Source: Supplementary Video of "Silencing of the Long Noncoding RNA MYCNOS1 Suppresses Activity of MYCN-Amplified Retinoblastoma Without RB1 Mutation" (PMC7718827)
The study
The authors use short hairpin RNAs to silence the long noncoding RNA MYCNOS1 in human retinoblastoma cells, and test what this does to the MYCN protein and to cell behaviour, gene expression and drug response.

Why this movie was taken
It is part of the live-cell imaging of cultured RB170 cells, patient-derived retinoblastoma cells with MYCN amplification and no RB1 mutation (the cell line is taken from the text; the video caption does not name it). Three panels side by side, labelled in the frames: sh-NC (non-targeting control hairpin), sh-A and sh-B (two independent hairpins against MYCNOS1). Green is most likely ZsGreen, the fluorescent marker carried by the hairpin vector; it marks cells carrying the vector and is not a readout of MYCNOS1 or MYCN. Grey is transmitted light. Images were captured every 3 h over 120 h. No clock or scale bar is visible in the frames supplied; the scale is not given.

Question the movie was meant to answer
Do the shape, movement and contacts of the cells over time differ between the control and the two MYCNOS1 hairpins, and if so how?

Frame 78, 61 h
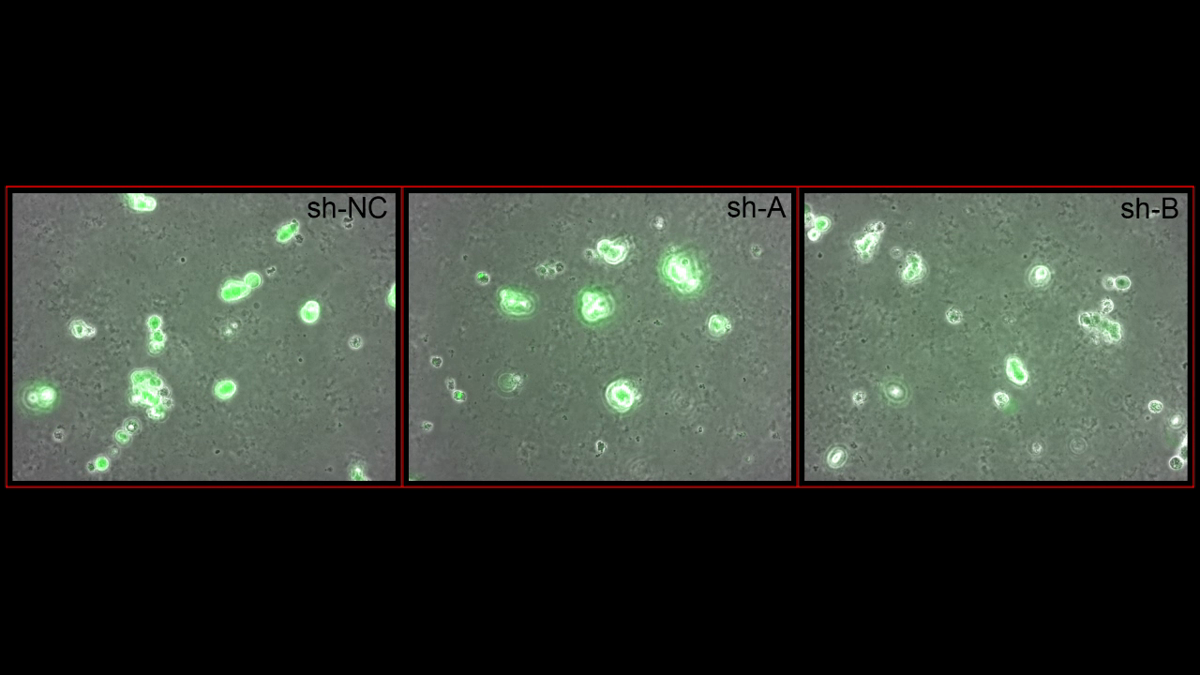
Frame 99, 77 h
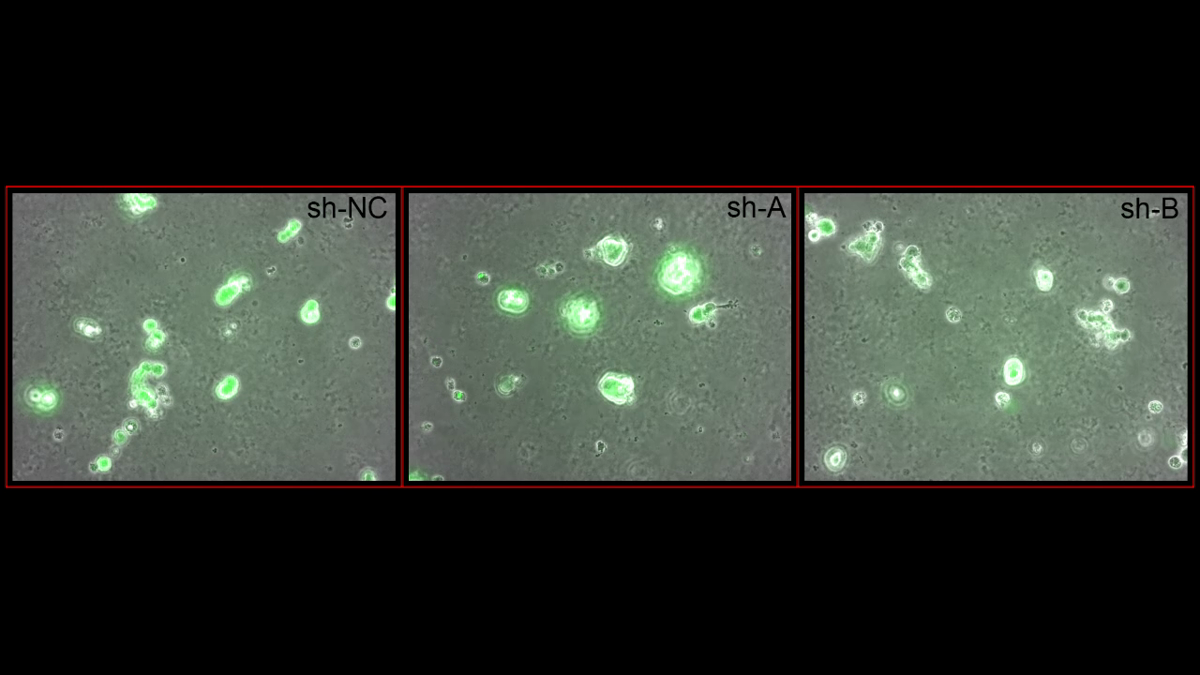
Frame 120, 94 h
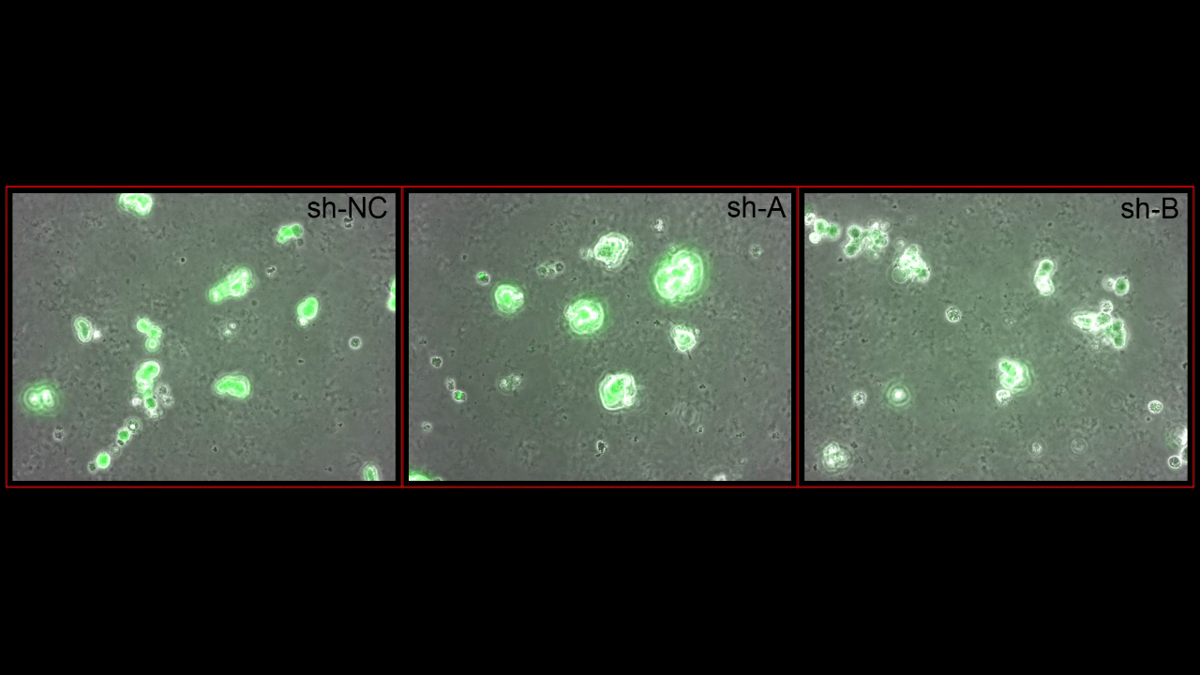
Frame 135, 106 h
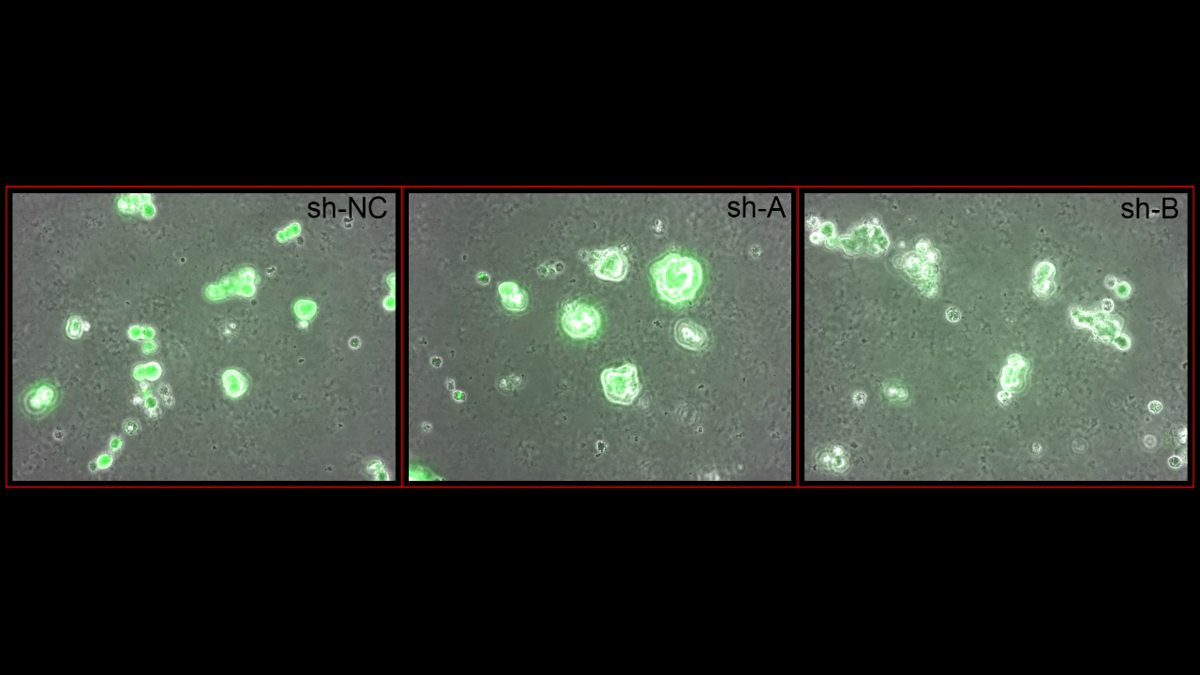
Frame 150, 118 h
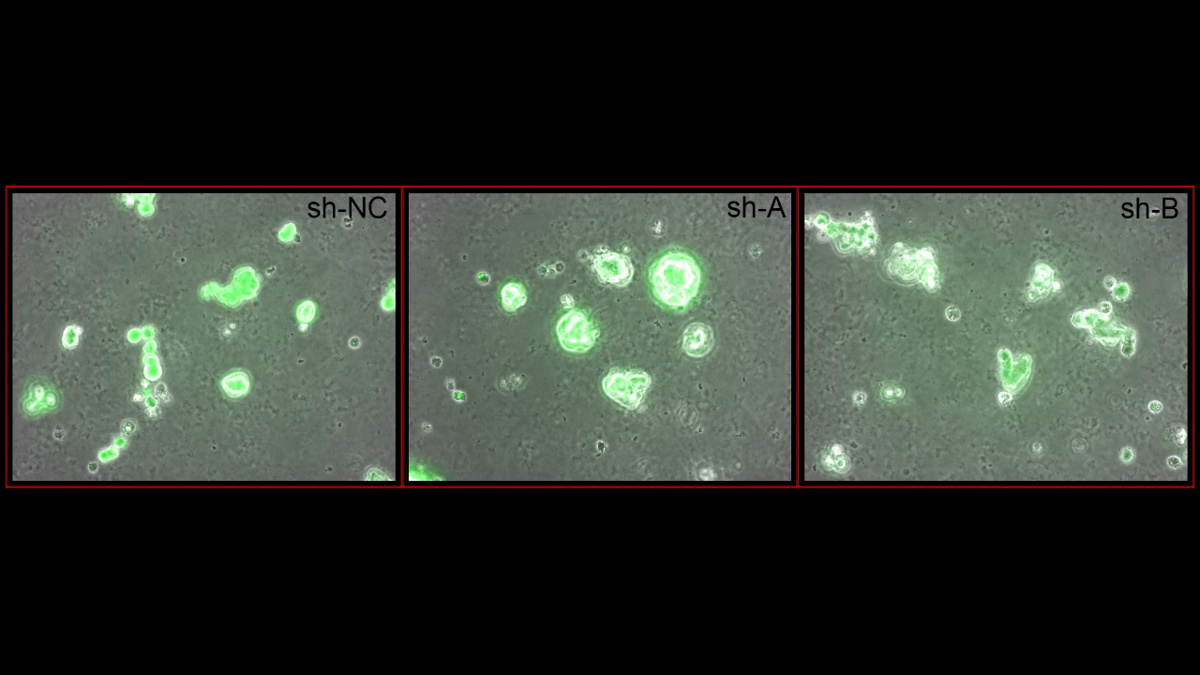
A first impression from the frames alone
A loosely attached retinoblastoma body repeatedly extends long, thin processes and then moves the way they pointed. Seen: a spike at 68 h, and by 72 h a dark process spanning the gap to the large cluster. The body is beside that cluster by 75 h. A new process with a branched tip appears on another side at 77 h, another points away from the cluster at 85-88 h, and fine spikes are present at 94 h. The body ends up on the side the 85-88 h process pointed. Established: retinoblastoma lines mostly grow as round floating or loosely attached cells, and long directed processes imply local grip and a polarised cytoskeleton. Inference: the processes find and pull on anchors, as in saltatory neuronal or neural-crest-like migration. Abortive neurite outgrowth is the alternative. Only one body in one hairpin field does this, so it cannot be assigned to MYCNOS1 loss.

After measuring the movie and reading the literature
Retinoblastoma cell group extends thin arms and shifts
One small group of eye-tumour cells with the lncRNA MYCNOS1 silenced throws out long thin arms and moves along roughly the same line, but whether the arms come first and pull is not shown, and the paper's own supplementary figure already follows this group.

The claim that this body extends processes 'and then moves the way they pointed' is not established. Four of 5 images with a long process fit, but these are 2 of 3 episodes in one body. Of all 11 marked processes, 6 are followed and 3 are opposed. A shuffled-step test gives P = 0.049 for long processes and 0.10 for all, and a test that keeps the body's own persistence gives 0.20. The most neuron-like process, branched at frame 99, was not followed (-0.45), nor were the spikes at frame 120. Steps are larger with a long process, 7.7 against 5.2 px, but P is 0.08, and moves as large occur without one.

The processes themselves are real. Retinoblastoma lines usually grow round and loosely attached, yet this small ZsGreen-positive sh-A group sends a dark process across to the large cluster at frame 90, a branched one east at frame 99, and others south to south-west at frames 108-114, 33-44 px from the body centre. The background is stable. There are only 51 real captures and the clock is inconsistent within the paper, so hours are approximate.

Processes agree better with where the body has just come from: 5 of 5 long ones point along the previous step, P = 0.003. They are therefore not retraction fibres, but movement along that line had already begun by the time each was imaged. Front protrusion during crawling fits best, about 50%; neurite growth with incidental movement is close, about 35%. Traction, order and neuronal identity are untested.

'Only one body' needs softening. The founder cell of this group has a forked process at frame 6, and the central sh-A cluster has one at frame 28, not followed. I saw none in the sh-NC or sh-B frames viewed, but the detector found only 2 of 5 known long processes and there is one field per condition, so no hairpin effect can be claimed from this movie.

The paper reports it. The text says MYCNOS1-depleted RB170 cells formed dendrites and moved toward or away from others, and Fig. S4E tracks this very body with insets of the frame-90 and frame-111 processes. It used 5% Matrigel and found axon-guidance genes raised. Neurites after MYCN knockdown in neuroblastoma, neurites in differentiated retinoblastoma cells and process-then-body migration in neurons are known. What is left is a direction test too small to decide, needing minute-scale imaging of many bodies in all three conditions.

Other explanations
1. Neurite outgrowth during differentiation, movement incidental: about 35%. For: branched frame-99 process not followed, central sh-A process at frame 28 not followed, weak next-step statistics, axon genes up. Against: alignment with the previous step. 2. Cell-cell tether at frame 90, left or made by the large cluster: about 10% for that image alone; later processes end in free space. Without frame 90, next-step agreement is 3 of 4 images but only 1 of 2 episodes. 3. Retraction fibres: under 5% for the long processes, since all 5 point with, not against, the previous step; short spikes may be. 4. Drift, convection or artefact: under 3%. Separately, a Matrigel effect independent of the hairpin cannot be excluded; it is compatible with any of these and one field per condition cannot test it.

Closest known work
Nearest: PMC7718827 (source, opened): same body, same processes, same movement. What is left beyond it is only the angle analysis, which is inconclusive, and the unfollowed branched process. PMC3022612 (opened): anti-MYCN shRNA gives neurites in MYCN-amplified neuroblastoma and scrambled does not; same logic, different tumour, still images. PMC3310877 (opened): differentiated retinoblastoma cells form neurites; same tumour, no MYCN silencing, no movement reported in the passages read. PMC7490296 (opened, review): neurons migrate by leading-process extension then somal translocation; same two-step form, different cells. PMC5822637 (opened): MYCNOS-01 regulates MYCN protein and growth; no neurite or motility result in the passages read.

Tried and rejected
Loose ridge detector: 571 sh-NC hits, those viewed mostly halos, discarded. Second version returned no output. Strict version kept only as weak evidence, 2 of 5 known found. Independent-images P = 0.02 withdrawn as the headline, because shuffled and circular-shift nulls give 0.049 and 0.20. Retraction-fibre idea rejected for long processes. First control crops missed the lower half and were redone (then 11, 12).

